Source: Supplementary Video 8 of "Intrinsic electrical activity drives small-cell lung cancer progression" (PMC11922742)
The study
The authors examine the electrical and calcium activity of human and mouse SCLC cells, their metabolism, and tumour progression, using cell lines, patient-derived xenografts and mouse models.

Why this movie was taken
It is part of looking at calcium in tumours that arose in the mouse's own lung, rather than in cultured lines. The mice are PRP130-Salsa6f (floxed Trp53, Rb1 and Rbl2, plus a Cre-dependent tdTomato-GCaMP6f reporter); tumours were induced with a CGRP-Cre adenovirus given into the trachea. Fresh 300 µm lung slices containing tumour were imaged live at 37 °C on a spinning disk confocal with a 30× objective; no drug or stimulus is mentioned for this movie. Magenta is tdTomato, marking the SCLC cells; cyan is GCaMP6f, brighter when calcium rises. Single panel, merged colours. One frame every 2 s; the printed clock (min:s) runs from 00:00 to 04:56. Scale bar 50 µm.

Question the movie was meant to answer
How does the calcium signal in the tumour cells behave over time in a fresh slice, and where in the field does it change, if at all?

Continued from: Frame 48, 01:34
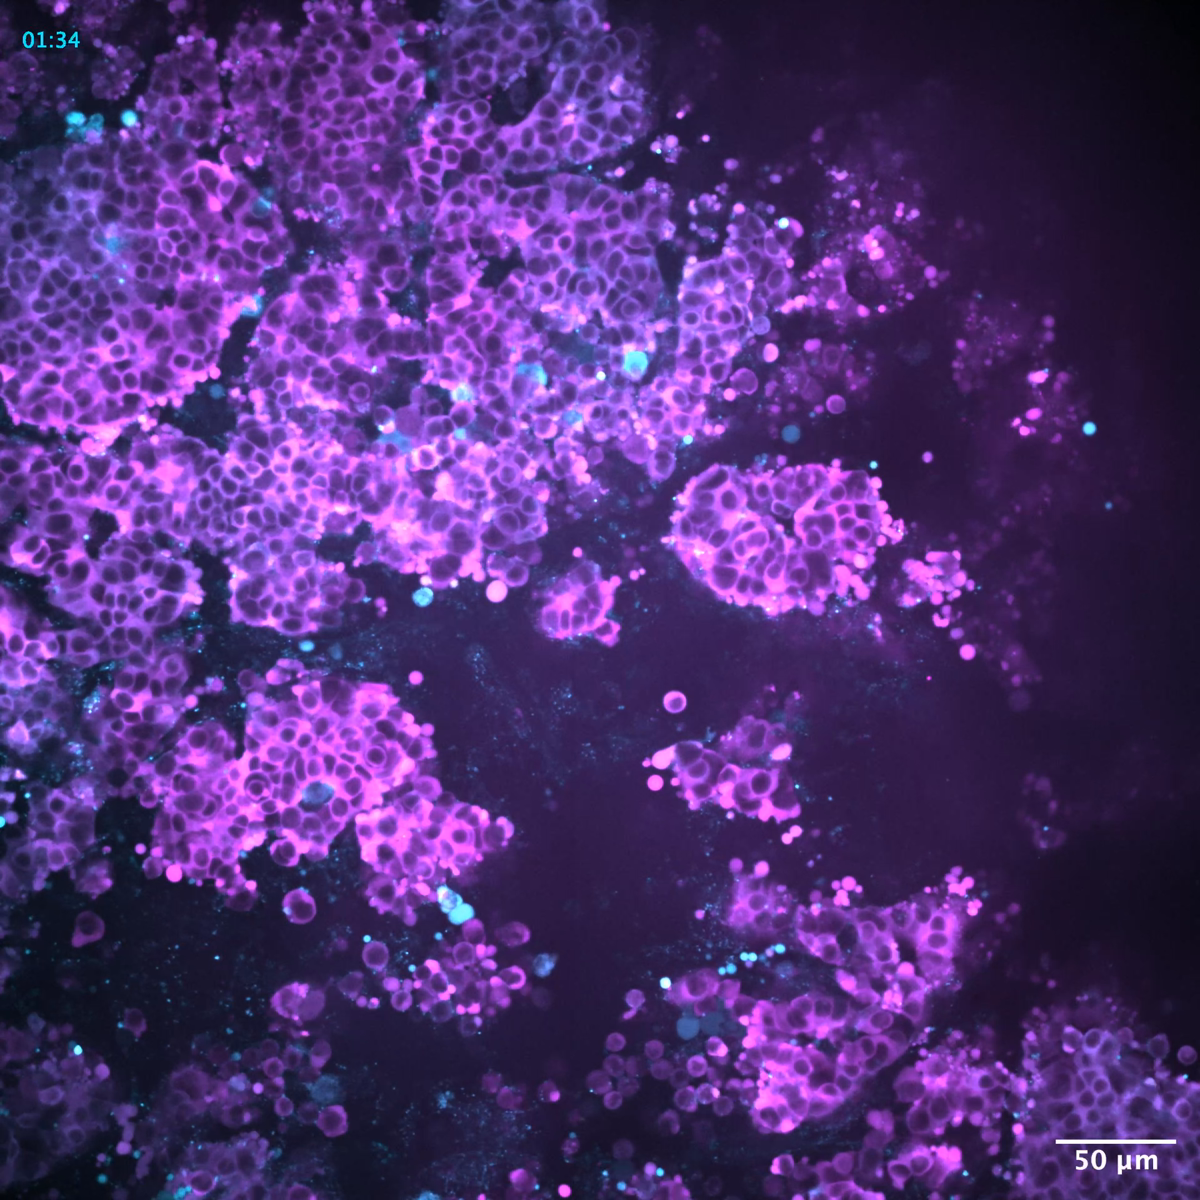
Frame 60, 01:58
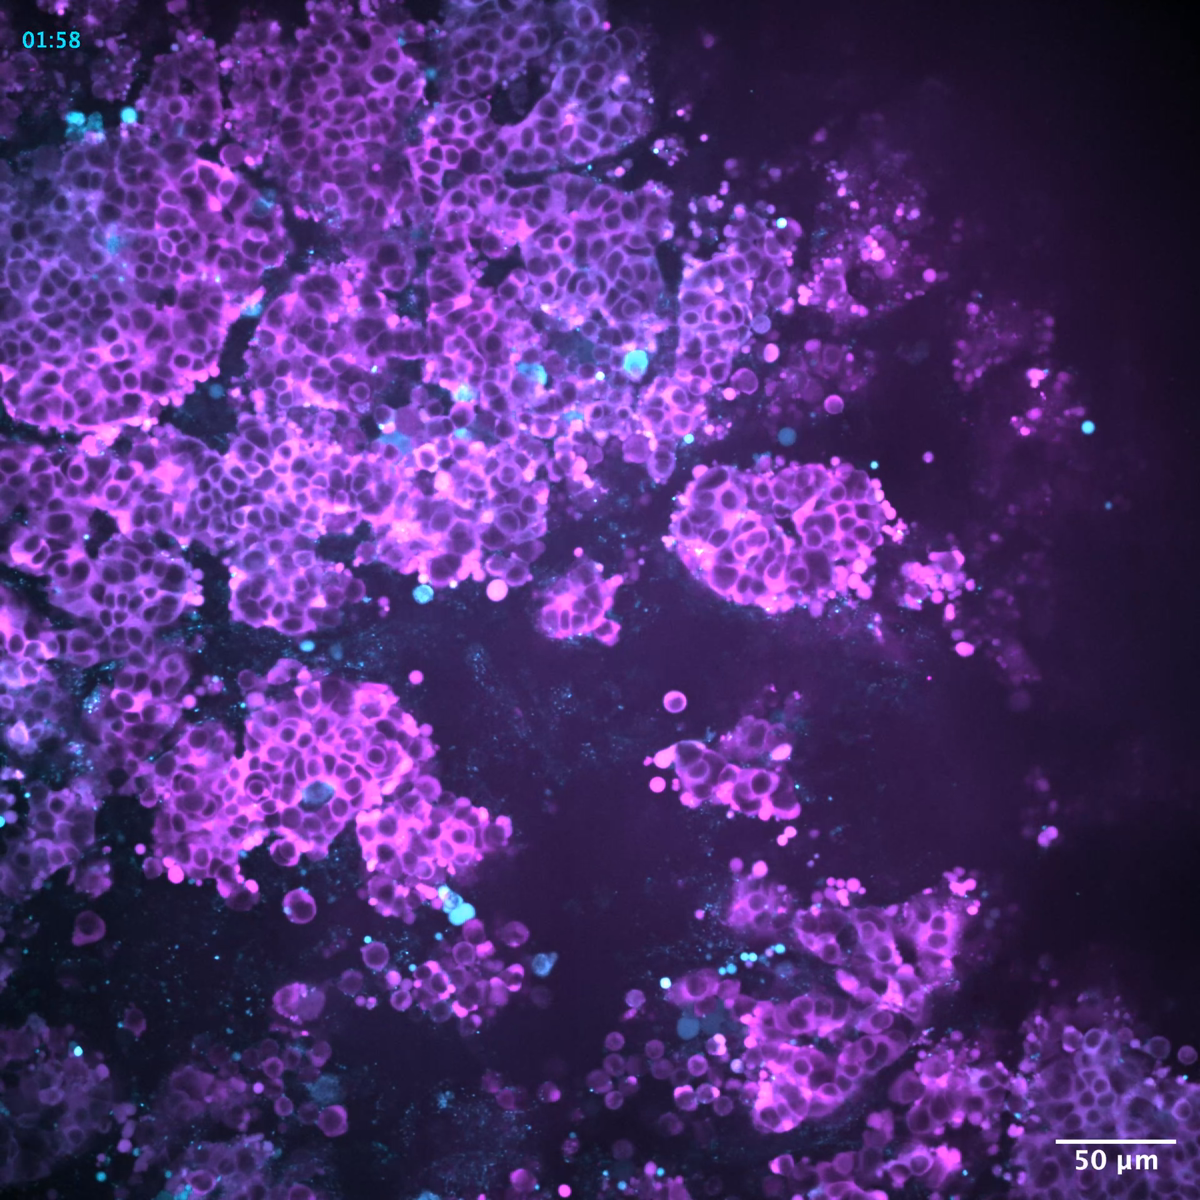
The tumour stays mostly quiet, but the round cell in the crescent's nest fires again, its third transient after 00:14 and 00:32. GCaMP6f jumps around its nucleus at 01:38, is much weaker at 01:40 and is near baseline by 01:42-01:44, while the tdTomato-marked nest holds its outline. Each of its events rises within a single two-second step and decays over a few seconds, so this cell repeats one stereotyped, self-limiting calcium entry or release at irregular intervals, with pumps clearing a small load. Touching cells show no matching rise.

At 01:46 a different cell in the central main mass, which also flashed at 00:30, fires for about six seconds. The rosette and the detached nest remain tdTomato-dominated, so neither resumes firing; they may be refractory or simply below threshold, which the movie cannot distinguish. The persistently bright bodies still barely change.

Far from the main nests, a small loose body becomes brighter in both tdTomato and GCaMP6f. Because the two rise together, it has more likely drifted into focus than fired.

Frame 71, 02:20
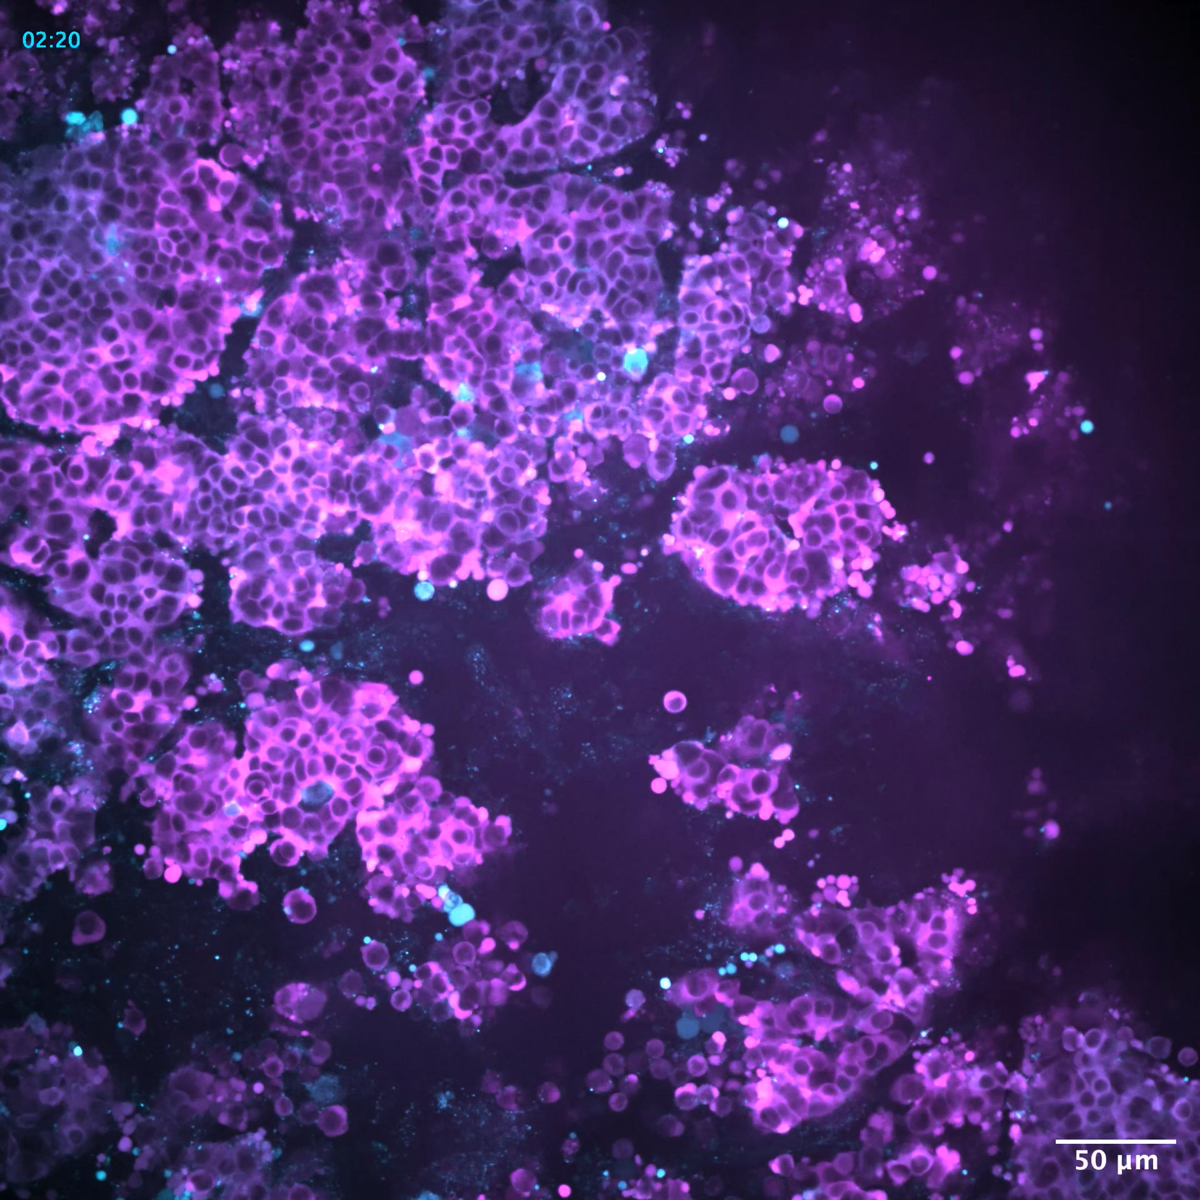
Calcium firing in the tumour remains sparse and local, with small, short signals rather than a coordinated burst. In the lower-left nest, one spot brightens in GCaMP6f around 02:04-02:06 and soon fades. By 02:18-02:20 a different cell in that nest shows a modest rise, too recent to tell how long it will last. Beside the rosette's cleft, GCaMP6f rises from 02:12, peaks at 02:14-02:16 and is falling by 02:20, at the same spot that lit at 00:58. The same cytoplasm has therefore probably fired twice, at similar strength, which points to a more excitable cell there. Neighbours stay tdTomato-dominated, so nothing spreads.

The long-bright bodies show no clear drop, which keeps them apart from the firing cells. At the end of the detached nest, tdTomato-filled cytoplasm bulges while its GCaMP6f relative to tdTomato is as low as at any earlier time, so this is blebbing or shifting rather than firing. Loose bodies beyond the nests brighten in tdTomato, probably as they drift into focus.

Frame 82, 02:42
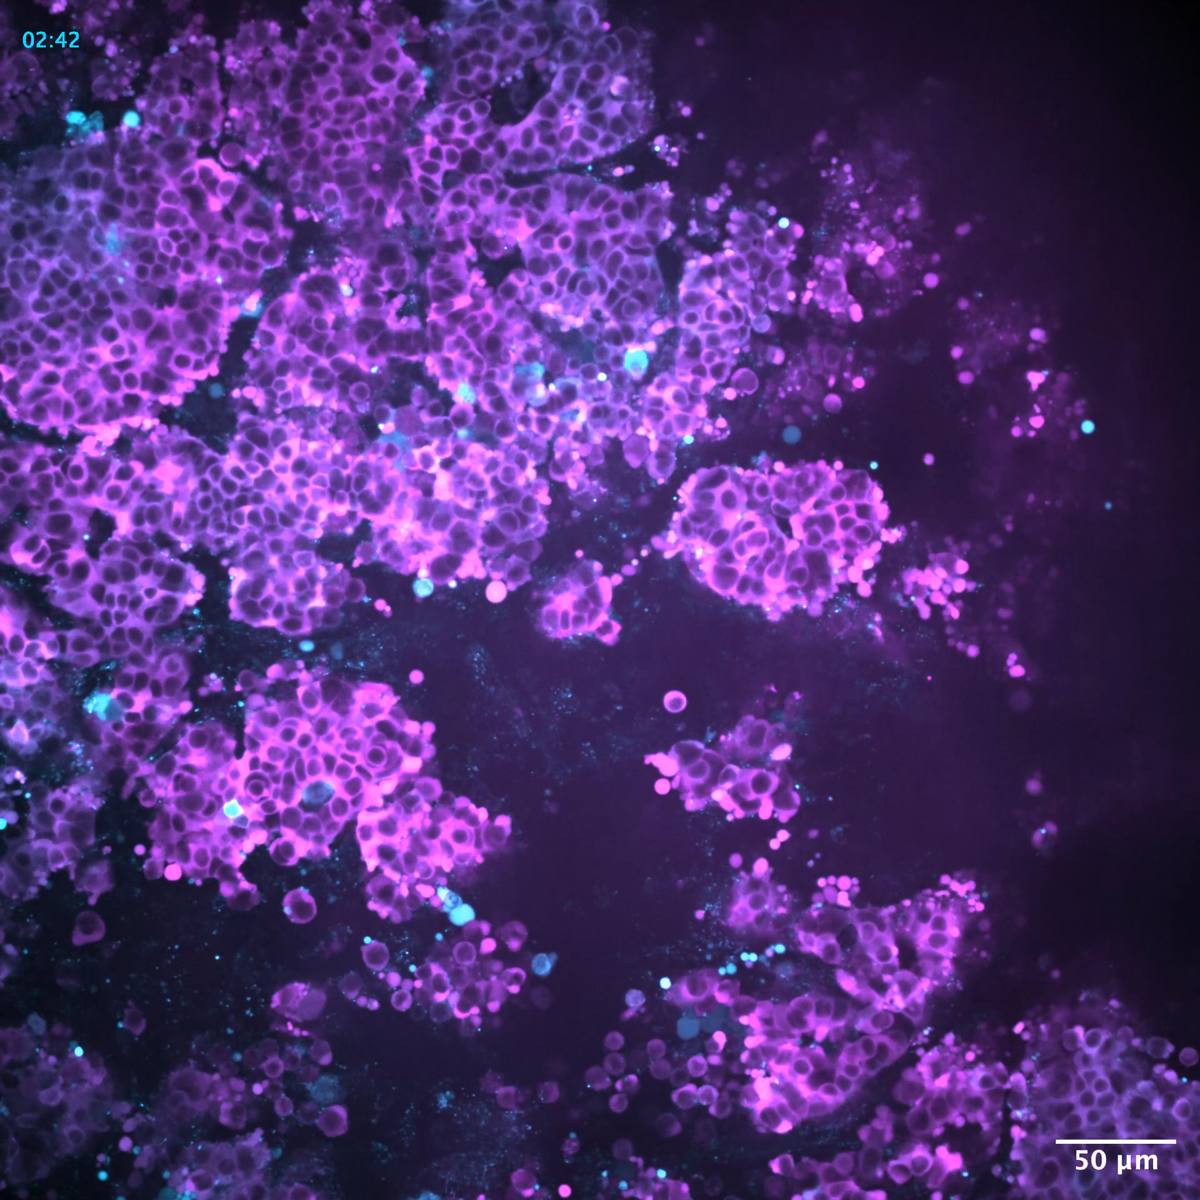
Calcium firing has picked up, and in two places it now involves touching cells. In the lower-left nest, the cell that showed a modest rise at 02:20 sags but does not reach baseline, then jumps to a much higher GCaMP6f level by 02:34 and is still high at 02:42. The first rise may have been a smaller entry or release; the second is sustained, so influx or release probably continues and outpaces the pumps. By 02:42 cells abutting it brighten faintly. In the main mass, one cell rises from 02:36 and the curved cytoplasm beside it follows at 02:42. These lags suggest short-range transmission, but the movie cannot tell junctions from secreted messengers or chance.

A granule-rich tumour region just outside the lower-left nest lights up at 02:40-02:42. No signal visibly travels to it from the firing cell, so shared paracrine drive is possible but independent firing explains it equally well. In the main mass, a cell near a persistently bright one flares at 02:30-02:32 and is largely faded by 02:40, as it did at 00:56; a cell in the crescent's nest fires briefly at 02:22, as it did at 01:14. One cell in the detached nest brightens at about 02:34-02:42. The rosette stays quiet.

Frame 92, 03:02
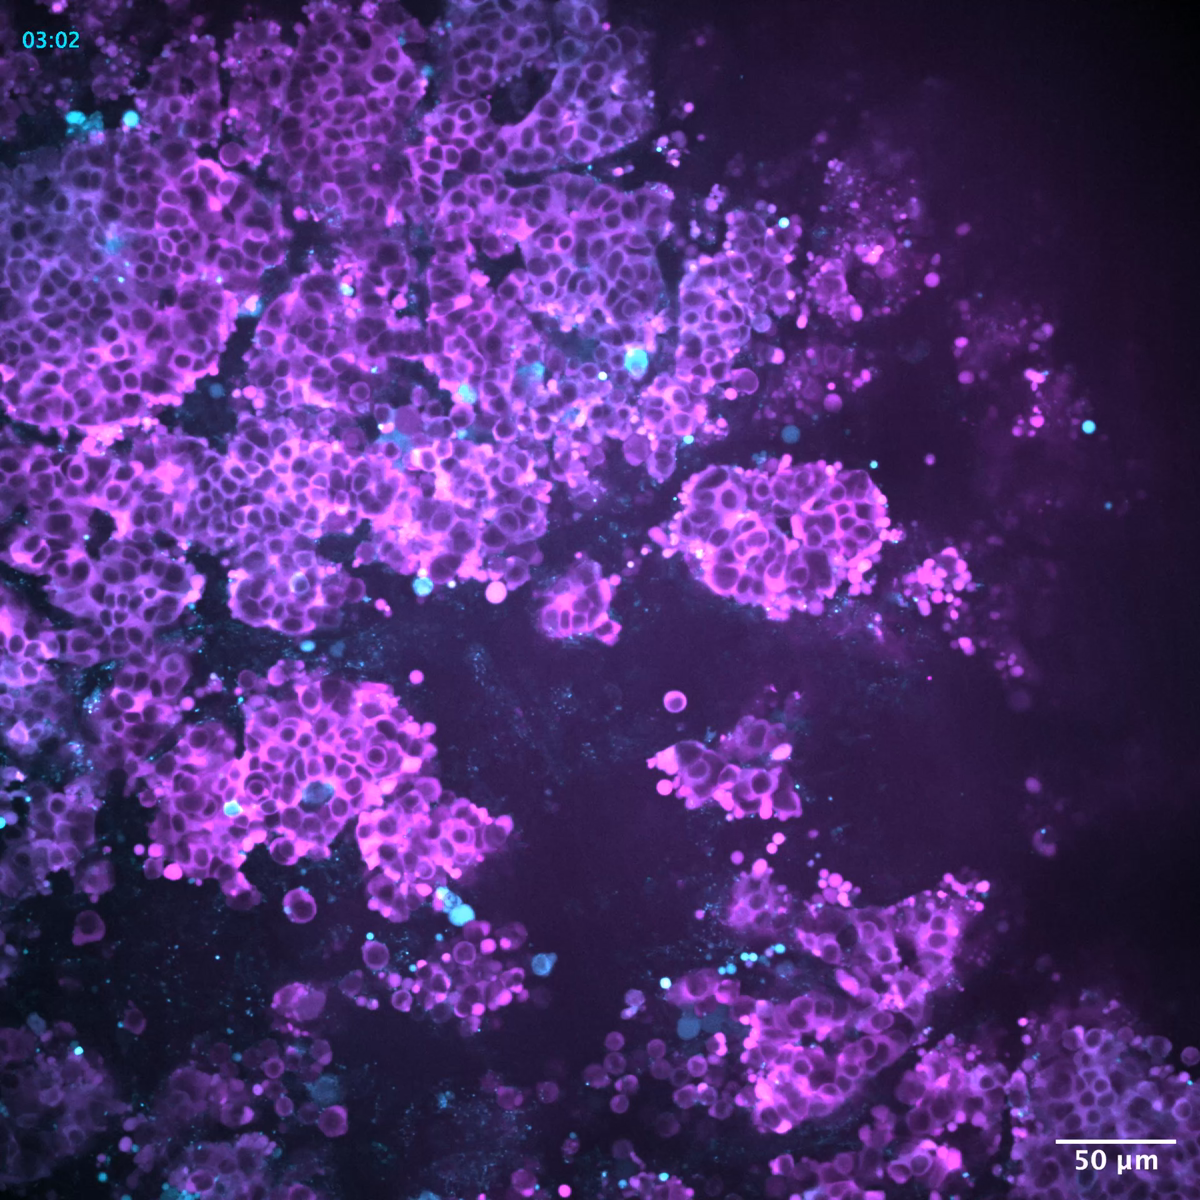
One cell in the lower-left nest is holding its calcium high, while its surroundings have already cleared their rises. It stays strongly GCaMP6f-bright through 03:02, nearly half a minute. It may be firing repeatedly, keeping calcium channels or store release active, or failing to clear its load; a single bright level cannot separate these. The cells touching it, faintly bright at 02:42-02:48, fade by about 02:54, and the region outside the nest is near baseline by 02:50. The neighbours' signal was therefore brief and weak even though the source cell stayed high, so any transmission is limited.

In the main mass, the curved cytoplasm that lit at 02:42 stays bright until about 02:54 while the cell beside it fades first. In the crescent's nest, the round cell fires a fourth time: it starts at 02:58, peaks at 03:00 and is already fading as a ring at 03:02. In the rosette, a cell on the side facing the main mass shows a faint, brief ring at 02:48, and the far-side cell that fired at 00:22 and 01:08 rises weakly at 02:54. Loose cells and fragments beyond the nests shift without a calcium rise.

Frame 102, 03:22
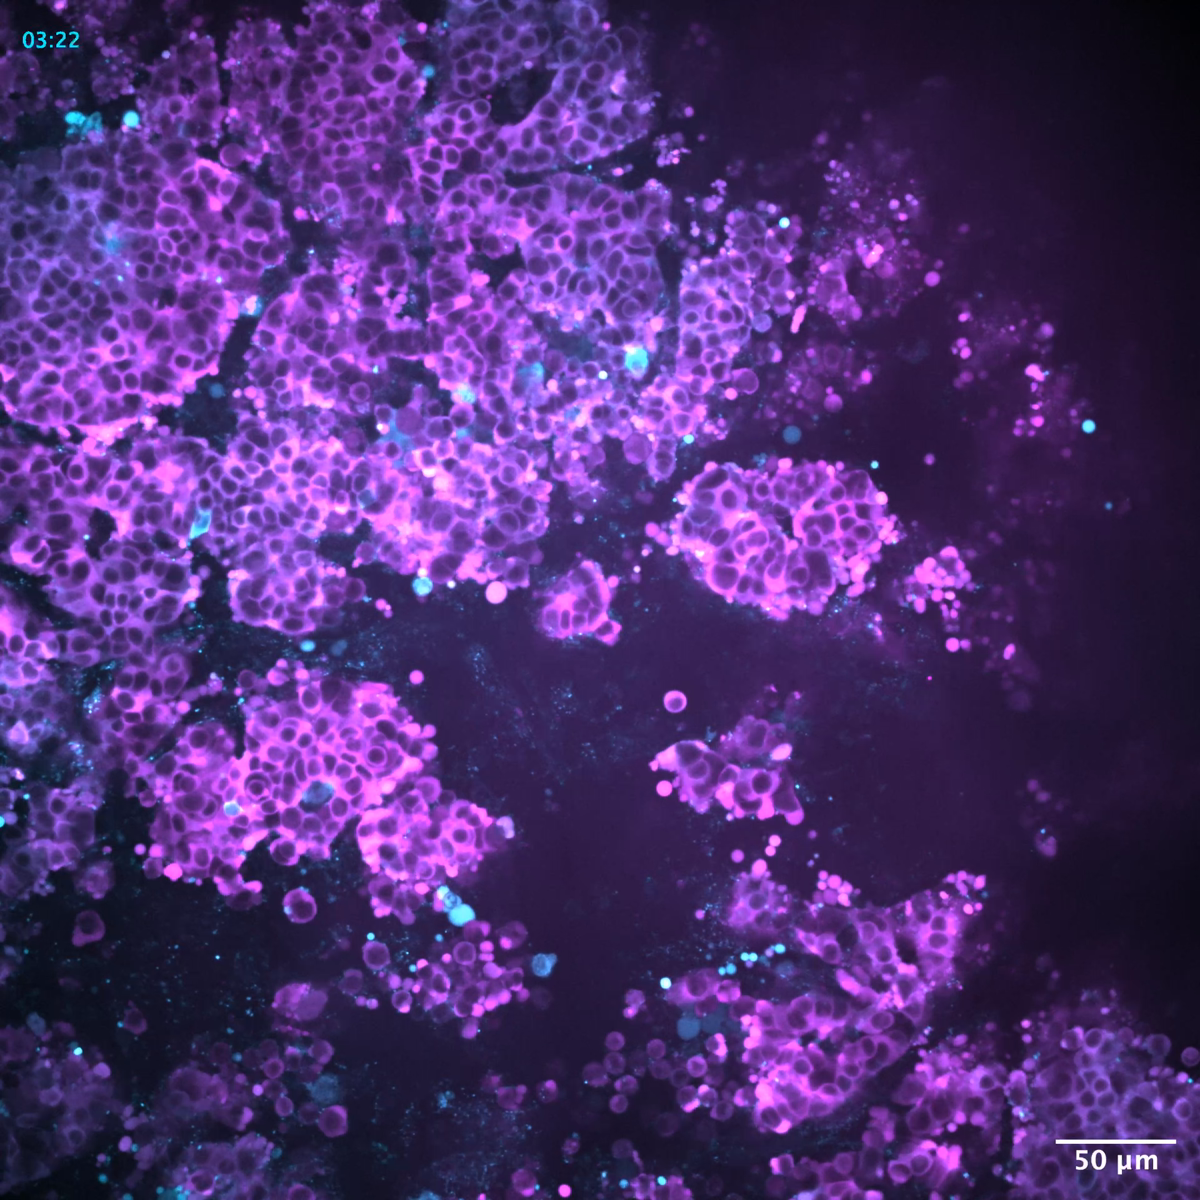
Calcium activity has moved to other tumour cells while earlier events wind down, so the asynchronous turn-taking continues. In the main mass, next to a gap between nests, a cell that was at baseline at 03:06 becomes GCaMP6f-bright at 03:08-03:10 and is still strongly bright at 03:22. Its signal fills the cell body while bordering cells stay tdTomato-dominated. A plateau of more than ten seconds suggests continuing voltage-gated entry or store release, perhaps from repeated firing.

The long-firing cell in the lower-left nest stays high until about 03:18 and then falls quickly, to roughly half by 03:22. A plateau followed by a sharp fall suggests that entry or release shut off, and it shows that the cell can still clear calcium, which weakens the idea of irreversible overload. The round cell in the crescent's nest has cleared its latest transient by about 03:06. At 03:06 the central main-mass cell that fired at 01:46 flashes again. By 03:22 a cell at the outer tip of the lower-left nest's adjoining lobe brightens in GCaMP6f, too late to judge its duration. The rosette and detached nest stay quiet.

